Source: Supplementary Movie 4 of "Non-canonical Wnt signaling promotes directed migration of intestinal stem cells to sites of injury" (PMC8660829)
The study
The authors damage the intestine of adult female flies, by feeding bacteria or with a laser, then film the living, dissected gut to ask how its different cell types behave and which signals control that behaviour.

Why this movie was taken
It looks at one differentiated cell type, the hormone-secreting enteroendocrine cells (EEs), for comparison with other cell types of the gut. Cytoplasmic GFP (shown in grey) was expressed in EEs for four days using the prospero promoter. The fly was fed Ecc15, a bacterium that damages enterocytes, for 16 h; the gut was then dissected and its posterior midgut (R4 region) imaged ex vivo by confocal microscopy. Single panel, 81 x 81 µm (500 x 500 pixels, about 0.16 µm per pixel), one frame every 10 min, 16 frames; the clock reads hours:minutes:seconds, 00:00:00 to 02:30:00. Coloured dots and lines were added by the authors and track the most distal region of the cell cortex of individual cells. Whole-sample drift is possible.

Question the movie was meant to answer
How do the shape and position of EEs behave over time in an infected gut?

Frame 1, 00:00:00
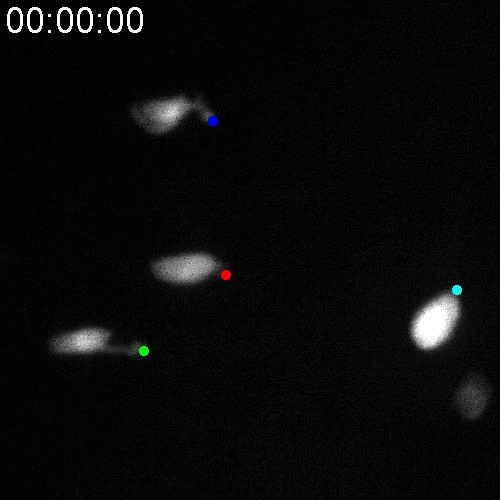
The fly's posterior midgut is a single-layered epithelium made mostly of large absorptive enterocytes, with small enteroendocrine cells (EEs) scattered among them and stem cells and their enteroblast progeny lying basally. EEs sense gut contents and release peptide hormones such as tachykinin. Ecc15 damages enterocytes, and in infected guts generally, stem cells divide and their progeny replace the losses. Here prospero-driven GFP fills only the EEs, so the dark areas between them are occupied by unlabelled neighbours, not empty space. The movie asks whether these differentiated cells change shape or move while the epithelium around them is challenged.

After 16 h of infection, the five visible EEs are well separated and have intact, smooth, oval or tapered bodies about 8–11 µm long, with no blebbing or fragmentation. Two also have a thin process: one is nearly straight and roughly 6 µm long, the other short and hooked. The other two tracked cells are compact, with their markers at a tapered end. The processes could be stable extensions, as known for some EEs, or active protrusions; a single frame cannot distinguish these. The differences in GFP probably reflect expression level or depth, not activity. The fifth, dim cell is untracked.

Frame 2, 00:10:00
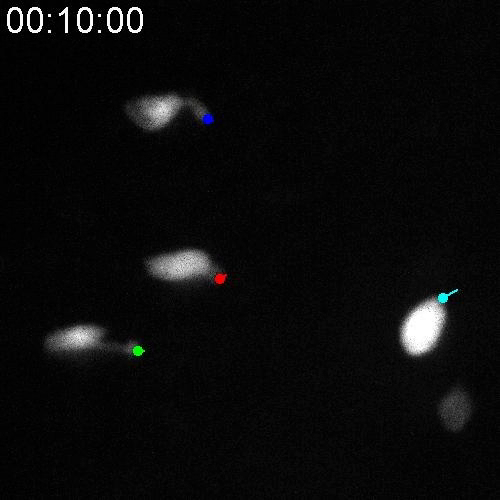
The EEs largely keep their shapes while the epithelium carrying them shifts. The three cells with the hooked process, the straight process and the tapered end all move about 1–1.4 µm in nearly the same direction. The bright compact EE moves about 2.2 µm and turns by roughly 8°, and its dim neighbour moves about 3 µm. Nearby cells travelling together, with displacement graded across the field, suggests passive tissue motion rather than migration, probably a change in visceral muscle tone or the dissected gut settling and deforming slightly. The bright cell's long track therefore says little about its own motility.

Measured against its own cell body, the straight process keeps its length. The hooked one keeps its bend and becomes slightly easier to see, with its tip about 0.6 µm farther from the body. The tapered EE now shows a faint short extension, with its tip displaced about 1 µm relative to the body. That could be a small protrusion, or an existing process tilting into focus. Two processes persisting for 10 min slightly favours stable extensions, but this interval is too short to exclude slow remodelling.

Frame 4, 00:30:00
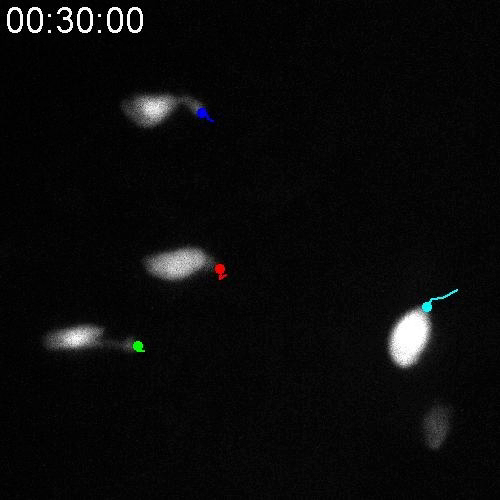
The EEs continue to be carried by a slowly deforming gut wall, with no clear sign of any of them crawling through the epithelium. Over 20 min the bright EE shifts about 2.7 µm and turns another 6°, and its dim neighbour shifts about 4.3 µm in roughly the same direction, while the other three bodies move only about 0.3–1.1 µm. The bright pair is therefore brought about 2 µm closer to the straight-process cell. The dim EE narrows by almost a fifth, while the bright one hardly changes width. This suggests local compression or tilting of the tissue, probably from muscle tone or settling, rather than active shape change.

Both processes persist. The straight one keeps its length, and the hooked one opens its bend as its tip rises about 0.6 µm relative to the body, without moving farther away. In the tapered EE, the tip of the short extension swings back by about 1.3 µm, mostly in the first 10 min, to near its original position relative to the body. Such a quick out-and-back excursion looks more like flexing, tilting or uncertain marking of a faint tip than growth.

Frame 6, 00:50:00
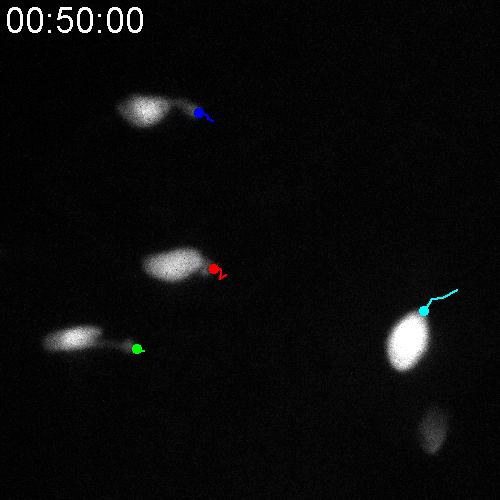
The gut wall's deformation subsides around the bright pair but not around every EE. The bright EE and its dim neighbour, which moved about 2.7 and 4.3 µm in the previous 20 min, now shift by only about 0.7 and 1 µm, and the tapered and straight-process bodies by about 0.5 and 0.3 µm. The hooked-process body now moves furthest, about 1.2 µm, slightly more than before. The fading shift of the bright pair fits settling of the dissected tissue or slow relaxation of the visceral muscle; the hooked cell's continuing shift shows that settling is uneven, or that this cell has some movement of its own.

Its tip follows by only about 0.5 µm, so body and tip move about 0.7 µm apart and the hook keeps opening. That could be slow remodelling of the cell, or an arched process flattening into the focal plane. The straight process keeps its length. The tapered EE's tip draws about 0.5 µm closer to its body as the faint stub shortens slightly. This could be minor retraction, but it is near the limit of marking such a tip.

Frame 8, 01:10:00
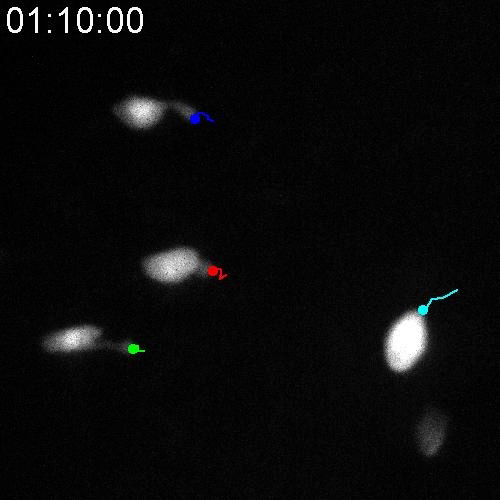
The EEs remain in the epithelium and the tissue carrying them has nearly stopped shifting, which supports settling of the dissected gut as the source of the earlier displacement. The bright EE ends only about 0.3 µm from where it was and its dim neighbour about 0.7 µm, while the tapered and straight-process bodies move about 0.4 and 0.2 µm. The hooked-process body shifts about 0.8 µm, again away from its tip.

The hooked process therefore goes on lengthening, its span between body and tip growing by about 0.5 µm. Its tip also drops about 0.8 µm in the last 10 min, partly undoing the opening of the bend, though uncertain marking of a faint tip could contribute. The straight process draws in by about 0.5 µm, mostly in the first 10 min, which tilt or poor visibility could explain. The tapered EE's stub lengthens slightly again, so its earlier shortening now looks like fluctuation rather than retraction.

The tapered EE's body meanwhile rounds up: it is now about 0.7 µm shorter and 0.4 µm wider than an hour before. Its whole signal has not faded, so this is not simply a cell dropping out of focus; lateral squeezing or tilt could both produce it. No body is drawn toward its process tip, so the movie still shows no EE clearly migrating.

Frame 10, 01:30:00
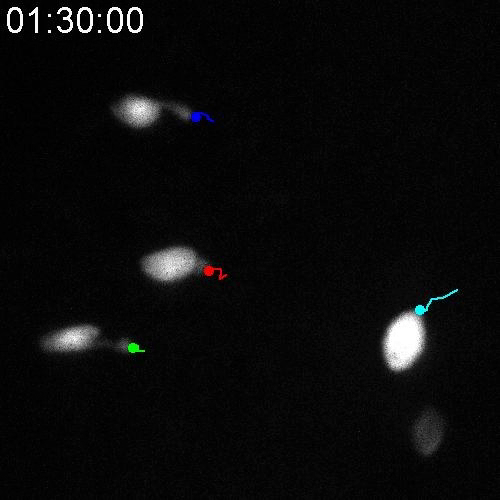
The EEs stay anchored while the whole piece of gut drifts slightly. All five bodies shift only about 0.2–0.7 µm in broadly the same direction. Such a small, shared shift points to whole-sample drift rather than cells crawling.

The straight process changes length by only about 0.2 µm, so its earlier shortening looks like wobble from tilt, marking error or slight flexing. The hooked process behaves differently: its bend opens further and its tip reaches about 0.4 µm farther out. The tip is now about 2 µm farther from the body than at the start, gained in small steps as the body moved away faster than the tip. A slow, sustained change in this cell's shape is therefore more likely than random wobble, although a process turning into the focal plane would also look longer. The tapered EE's stub changes by only about 0.3 µm.

The hooked process now shows a thin neck leading to a wider, brighter end, as the straight one has from the start. This could be a swelling where hormone is stored or released, but cytoplasmic GFP cannot show that, and part of the neck may lie out of focus. Both processes still being there after 90 min fits established extensions of resident cells, at least one of which can change its form.

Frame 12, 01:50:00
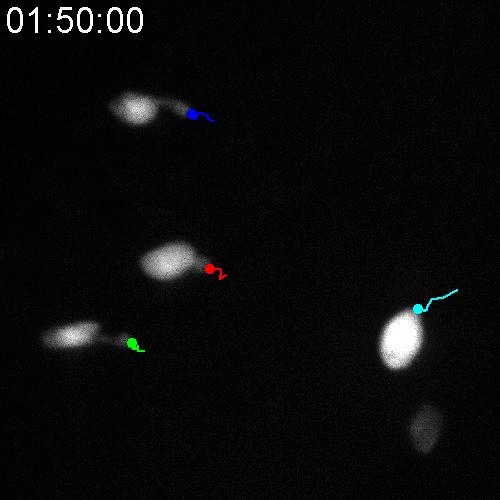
The EEs stay resident in the epithelium and are simply rocked by the tissue. All five bodies end only about 0.4–0.8 µm from where they were, displaced mostly in the same direction. On the way, the three cells with extensions swing sideways together by roughly 0.5–0.7 µm, then at least partly return, while the bright EE does not share the return. In the same 10 min these three cells all dim by about 15%, then partly recover. Dimming that coincides with the joint swing indicates that the tissue also moved briefly in depth, so it does not report a change in the EEs' GFP or activity. A reversible tilt or flexing of the gut wall, perhaps from muscle tone, explains this better than crawling.

The hooked process stays extended, its tip about as far from the body as before. The straight one shortens and the tapered cell's stub lengthens, each by only about 0.4–0.5 µm, within the wobble seen before. The neck-and-swelling form persists in both long processes through the depth shift, which supports a real, standing shape, though not what the swelling contains.

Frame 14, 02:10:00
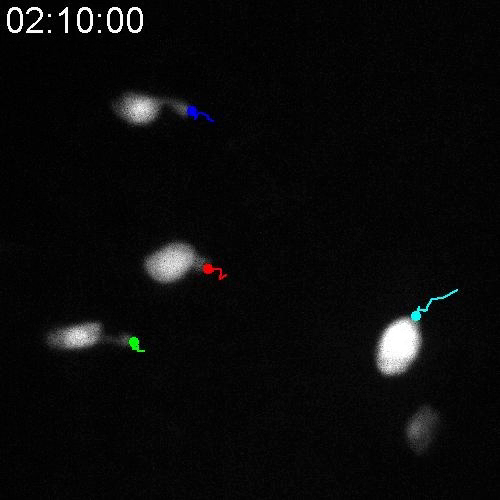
The EEs remain anchored, but the gut wall deforms again locally. All five bodies first shift together by about 0.3–0.6 µm, as in sample drift. Then the bright EE and its dim neighbour swing back toward the other cells, and the bright one jumps about 1.4 µm in 10 min and turns by about 5°, while the other three bodies stay nearly still. Its distal edge and body move as a unit without stretching. The dim EE shares the sideways part of the step but not all of it, so the pair ends up more than 1 µm closer together.

In the same step the dim EE tilts by roughly 13°, and its signal rises by about a fifth overall and by half in its brightest part. A change in depth and tilt of this patch of wall is more likely than new GFP made within 10 min. Uneven local compression fits all of this, from muscle tone or perhaps unlabelled enterocytes changing shape between the cells, though a brief active shift of the bright cell cannot be excluded.

The straight process shortens by about 0.6 µm between body and tip, and the tapered stub by a similar amount. The hooked tip sits about 0.4 µm nearer its body with a more arched neck, the first clear reversal of its long extension. All three shorten while the tissue is moving, so tilt is as likely as retraction. The tapered EE's body continues to round and has turned by about 8°.

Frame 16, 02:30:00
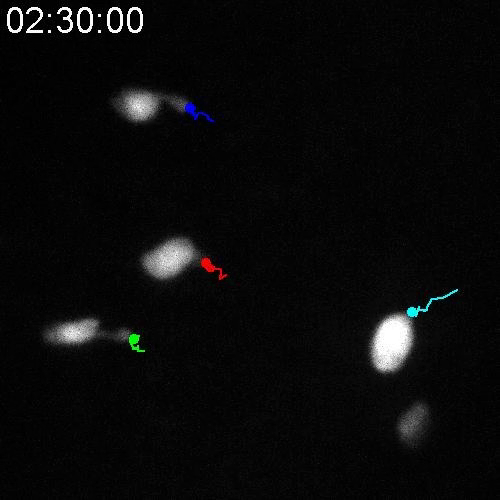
The EEs end the movie in place, carried by a gut wall that still flexes. In the first 10 min, all five bodies share a shift of about 0.5–0.85 µm; on top of it the bright EE and its dim neighbour move about 0.4–0.6 µm toward the other three, which move slightly the opposite way, closing the gap by roughly 0.6–1 µm. In the next 10 min, all five move in one direction by about 0.5–0.8 µm. That suggests sample drift with brief local compression superimposed, perhaps from muscle tone. The bright EE tilts back by a few degrees without elongating. The dim EE tilts another 10° or so and brightens further before levelling off, as expected if this patch of wall keeps turning in depth.

The hooked process stays arched and draws in by another 0.3 µm, the straight one regains about 0.6 µm, and the tapered EE's stub extends and partly returns.

Over 2.5 h, the bright EE's distal edge is displaced about 8 µm, but its body and neighbour largely share that motion. The hooked tip ends only about 1 µm farther from its body than at the start, after reaching about 2 µm at 01:30. That slow opening and partial return is the clearest cell-specific change, and one plane cannot tell remodelling from tilt. These EEs show no clear independent migration, although slower movement, or behaviour in other EEs, cannot be excluded.

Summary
EEs are scattered secretory cells held within an enterocyte epithelium, sensing gut contents and releasing hormones. In this Ecc15-infected R4 region, prospero-driven GFP shows five intact EEs, none dividing, fragmenting or leaving the field. At 00:00, two bear slender processes, and both persist to 02:30. The straight one varies by less than about 1 µm. The hooked one opens and lengthens in small steps until its tip is about 2 µm farther from the body at 01:30, then gives back about half. A third EE has a faint stub whose tip swings by up to about 1.3 µm without sustained growth.

Most displacement comes early. By 00:30, the bright EE and its dim neighbour have moved about 5 and 7 µm, the other bodies about 1.4–2.5 µm. Motion mostly subsides by 01:10, the hooked cell's last. A joint swing at 01:40 comes with dimming, so the tissue moved in depth, and between 02:00 and 02:20 the dim EE tilts and brightens as the bright pair shifts. Final body displacements range from about 2 to 10 µm, with neighbours moving alike. The tissue was probably deformed by settling or muscle tone and carried the EEs; visceral muscle can keep contracting in explanted guts (PMC9578704). The tapered and hooked cell bodies become shorter and rounder.

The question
The movie answers this partly. These EEs keep their basic form and make no clear independent migration over 2.5 h. The 00:00 and 02:30 frames show the same processes still in place and modest body rounding without new long protrusions. The bright EE's distal edge moves about 8 µm, but its body does too and its untracked neighbour moves about 10 µm, so the track mostly reports tissue motion; the 00:00 and 00:30 frames show this best. Small active movements cannot be separated from deformation without a labelled reference. Five cells in one gut, with no uninfected control or other cell type, cannot show how infection affects EEs or how they compare.

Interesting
First, the hooked process lengthens while its tissue, judged from the spacing of the five bodies, is narrowing along much the same axis. Simple squeezing should have shortened it, so slow remodelling or a process turning into the focal plane is more likely (moderate confidence for the change, low for its cause). Imaging in 3D with a membrane marker, and blocking actin, would separate these.

Second, the tapered EE shortens from roughly 10.5 to 9 µm, widens and turns by about 20°. The bright pair comes about 2.5–3.5 µm closer to it, but the EE also rounds while that distance barely changes, so local compression is at most part of the cause (low confidence). Labelling enterocyte membranes and relaxing the muscle would test this.

Third, both long processes have a wider end beyond a thin neck, in the straight one from the first frame. This could be a site of hormone storage, or a foot contacting neighbours or basement membrane. The shape is fairly certain; its function is a guess. Tachykinin staining, a vesicle marker and electron microscopy could distinguish these.

